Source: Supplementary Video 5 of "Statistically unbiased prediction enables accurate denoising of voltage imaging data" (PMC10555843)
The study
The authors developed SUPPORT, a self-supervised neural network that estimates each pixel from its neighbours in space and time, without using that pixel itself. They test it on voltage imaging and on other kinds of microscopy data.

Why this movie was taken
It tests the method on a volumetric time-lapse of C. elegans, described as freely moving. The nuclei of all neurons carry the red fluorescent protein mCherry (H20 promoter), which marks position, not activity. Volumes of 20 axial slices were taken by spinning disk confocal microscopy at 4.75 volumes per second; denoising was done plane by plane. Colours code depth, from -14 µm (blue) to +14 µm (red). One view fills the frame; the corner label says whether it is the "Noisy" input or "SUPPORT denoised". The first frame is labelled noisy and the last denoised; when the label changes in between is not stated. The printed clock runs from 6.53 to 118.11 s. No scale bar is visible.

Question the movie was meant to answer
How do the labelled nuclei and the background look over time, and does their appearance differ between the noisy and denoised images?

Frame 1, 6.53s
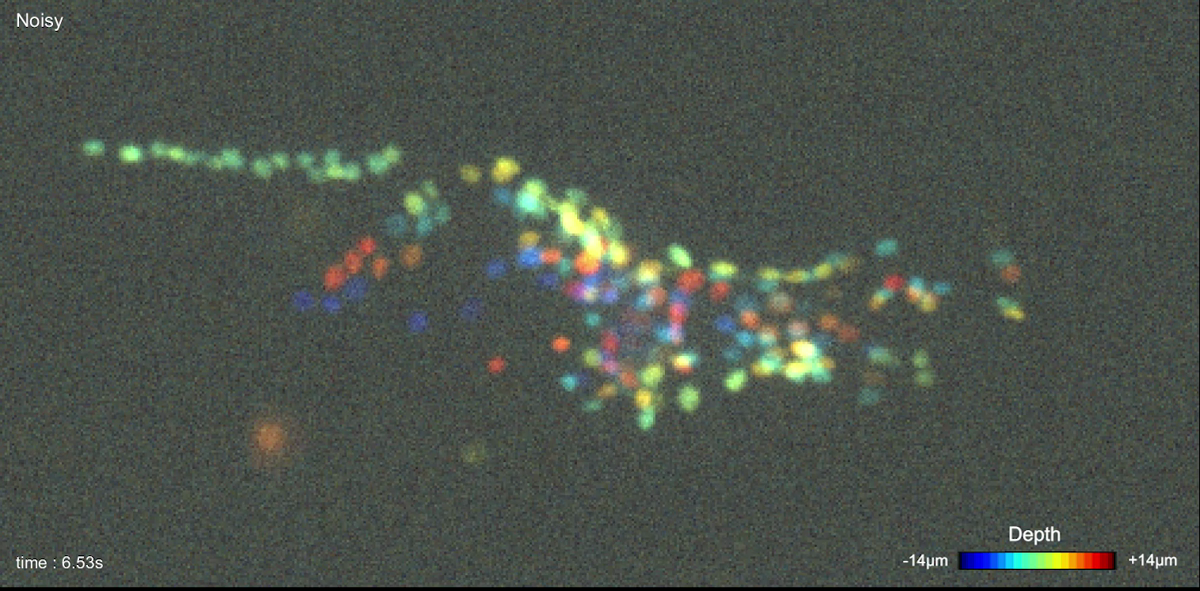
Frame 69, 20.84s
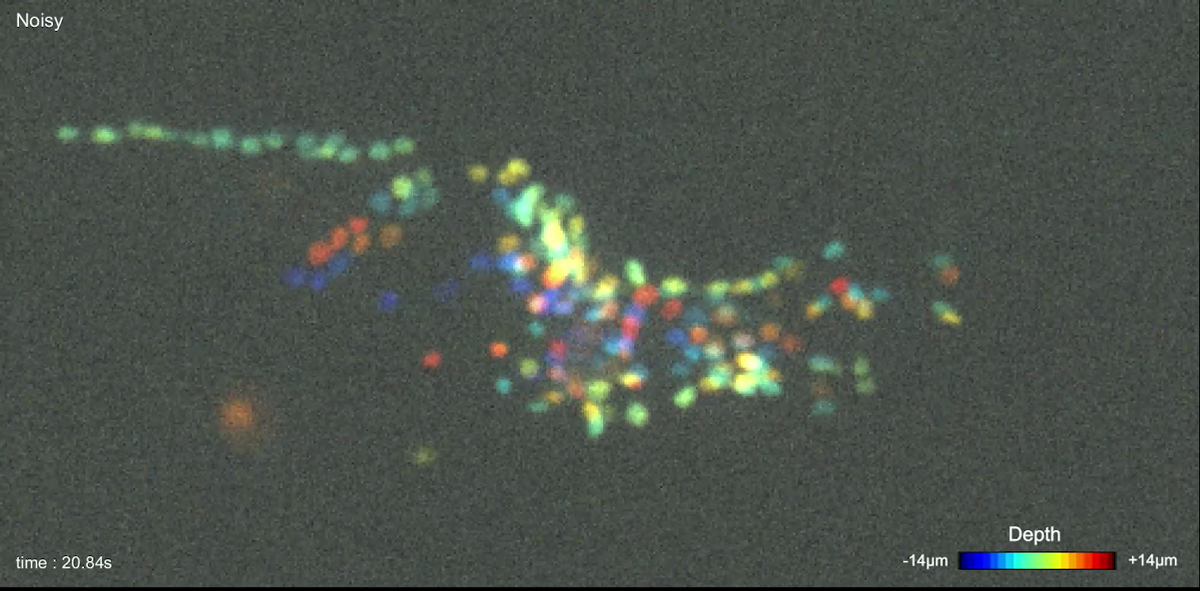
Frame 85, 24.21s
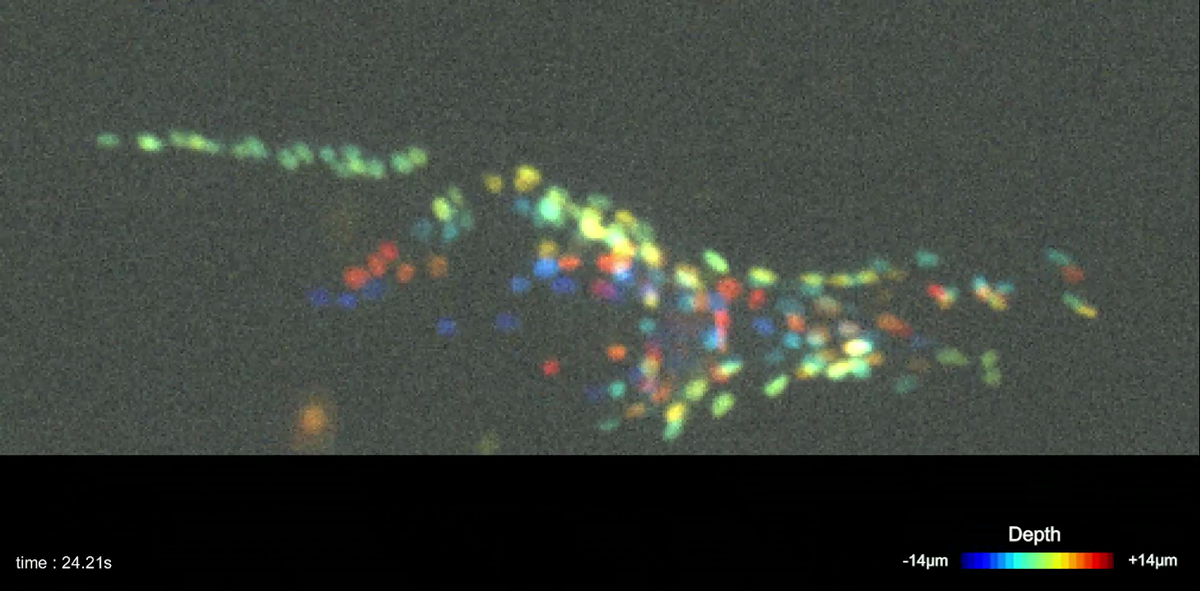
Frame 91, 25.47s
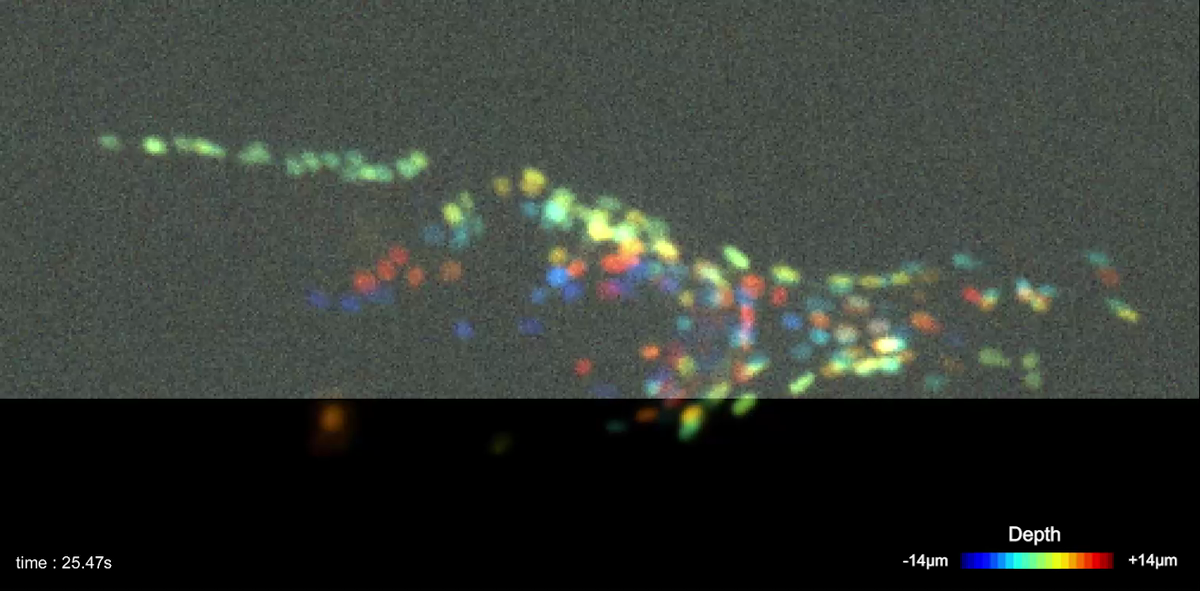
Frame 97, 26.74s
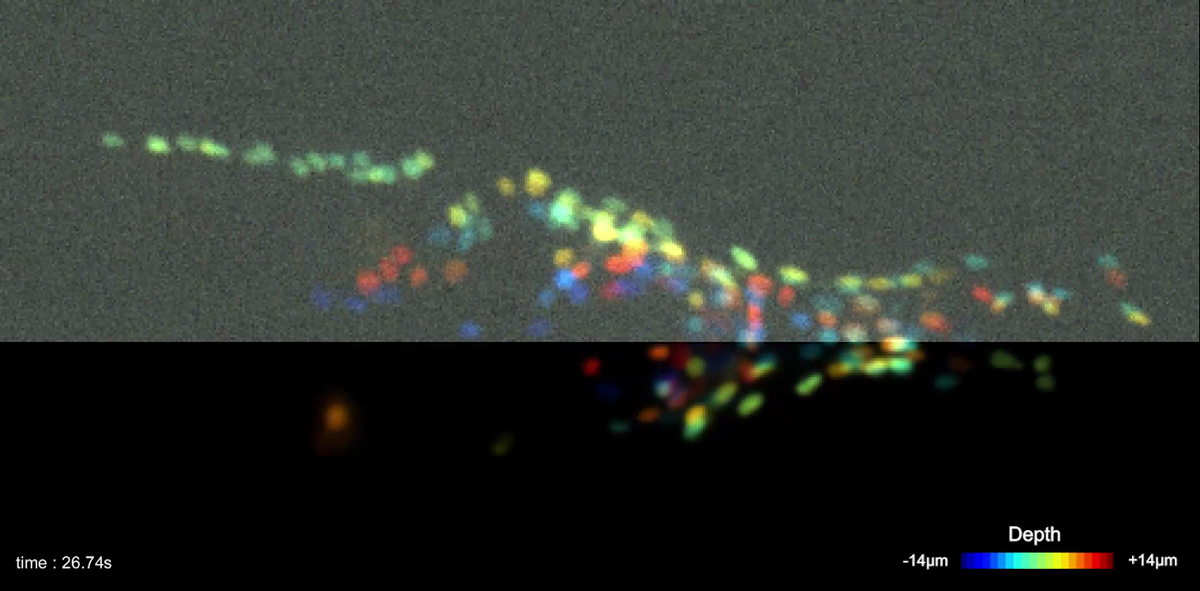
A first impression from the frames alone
Lateral tissue slides further than both the ventral and the dorsal side in each head stroke. Seen in frames (notes 9, 15, 17 to 20): in several extensions and retractions, lateral nuclei behind the ring travel two to several times as far as ventral and dorsal neighbours at a similar level along the body. Dorsoventral bending should place the middle between the two sides, so it cannot easily give a middle that outruns both. Inference: lateral or inner tissue, perhaps carried by the pharynx, slides past a better anchored body wall. If so, cell bodies and the processes linking them to the ring are sheared with each stroke, and a body treated as one elastic sheet would be tracked wrongly. A sideways bend, toward or away from the viewer, could add to the effect.

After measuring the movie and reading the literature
Inner worm-head cells slide past their neighbours
In all 11 head strokes measured in one worm, a few inner and one-sided nuclei behind the brain ring moved nearly as far as the head tip and slid past nearby ventral and dorsal nuclei, perhaps because they ride on the stiff feeding tube, which is not visible.

Three tests this claim needs could not be run: naming the cells, seeing the pharynx or cuticle, and fitting the raw three-dimensional volumes. What follows is motion in one worm, in a depth-coded projection.

The worm repeatedly shortens and extends its head. Behind the nerve ring, a few nuclei travel further than those ventral and dorsal to them. In 11 of 11 strokes, securely tracked inner nuclei (57, 68) moved 1.8 to 4.2 times as far as ventral and 1.5 to 2.7 times as far as dorsal nuclei. The right-lateral pair (42, 56) did so in 11 of 11 and left-lateral nuclei in 10 of 11 against neighbours at similar level, but there the dorsal nuclei were less securely tracked. Nuclei just behind the ring gap did so clearly in only 6 of 11. Nucleus 56 lies ahead of ventral nucleus 52 when the head is extended and behind it when retracted, in all three segments. Noisy and denoised frames agree.

Smooth bending with stretch does not predict the fast nuclei. A fit to 36 outer nuclei underestimated all four held-out fast nuclei in all three segments, by more than any of 2000 random sets of four. It does predict the left-lateral nuclei, so for them nothing beyond bending and stretch is needed. That narrows the first reader's claim: the unexplained group is four or five securely tracked nuclei, inner or on one side, not lateral tissue in general. Several of my earlier close-neighbour comparisons failed a forward-back check and were withdrawn, so a sharp slip surface is not shown.

The fast nuclei follow the head tip at 0.88 to 1.0 although they lie far behind it. A front inner set also outruns an outer neighbour. The simplest reading is a stiff pharynx, fixed at the mouth, with attached cells moving inside a compressed sleeve of ganglia. This is inference. The label also marks GLR glia and probably pharyngeal gland cells; if the fast nuclei are pharyngeal or pharynx-lining cells, the motion is ordinary anatomy.

The source paper plots unequal tracks for five neurons without discussing tissue. Toyoshima and colleagues reported that pharyngeal cells vary in position as a group separate from other head cells, mainly between animals. What is left as new is the same separation within one animal, over seconds, at 10 to 15 um. My searches covered titles and abstracts only. The practical point is that one smooth bending sheet would misplace these few nuclei when tracking.

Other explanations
1. Lateral-ganglion neurons themselves slide over the body wall (first reader). About 0.2. For: right-lateral 11 of 11, left-lateral 10 of 11 against dorsal neighbours at similar level. Against: the smooth local fit predicts the left-lateral nuclei (residuals 0.00, +0.07, -0.05), and 57 and 68 are mid-depth. The needed test, naming the cells, cannot be run here.

2. Smooth bending, sideways included, plus stretch. Under 0.1 for the fast group (leave-out test above); sufficient for the left-lateral nuclei. The full test needs the raw three-dimensional volumes. My first global fit behaved badly at the dorsal edge and is not relied on.

3. Steep but continuous shear rather than a slip surface. Open; cannot be separated with these nuclei.

4. Stage or worm translation: rejected, order changes.

5. Plane-by-plane scan timing: unlikely; offsets of whole strokes, no lag, mid-depth nuclei included.

6. Denoising: rejected; same result in noisy frames 1-76.

7. Tracking errors: real for some nuclei, which were removed; the result survives.

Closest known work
Nearest: PMC7081613 (Toyoshima 2020, opened in parts). Pharyngeal cell pairs and lateral ganglion pairs vary little relative to each other; centring on the pharyngeal neuron MI reduces pharyngeal variation and generally increases the rest; pharynx position differs between animals and pushes neurons aside. Same: pharyngeal cells as a group positionally separate from other head cells. Left as new: a within-animal, seconds-scale, repeated relative displacement of about 10-15 um; that paper says within-animal movement is largely removed by translation.
PMC1904197 (twisted pharynx, keyword read): tendons link pharynx and body wall basal laminae; no head strokes.
PMC12912725 and PMC5436637 (keyword read): non-rigid head deformation; in passages read, no separate sliding layer.
PMC8009680, PMC11142724, PMC8367385, PMC9584436, PMC10943081: titles or abstracts only. A last search found nothing closer.

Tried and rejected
First tracker failed on fast jumps; a second version returned nothing. Some close-neighbour comparisons in a check were withdrawn after forward-back checks. After strict filtering, no fully passing dorsal nucleus is left for the right- and left-lateral comparisons, so those rest on dorsal nuclei failing 1 of 7 spans. Mark 148 was mistracked and 147 fails 2 of 7 spans; marks are not used for the main claim beyond a common rescaling of slopes. High gain showed no cuticle outline beside the nuclei, so the cuticle test could not be run. Frames 77-135 and 228-398 were not tracked.

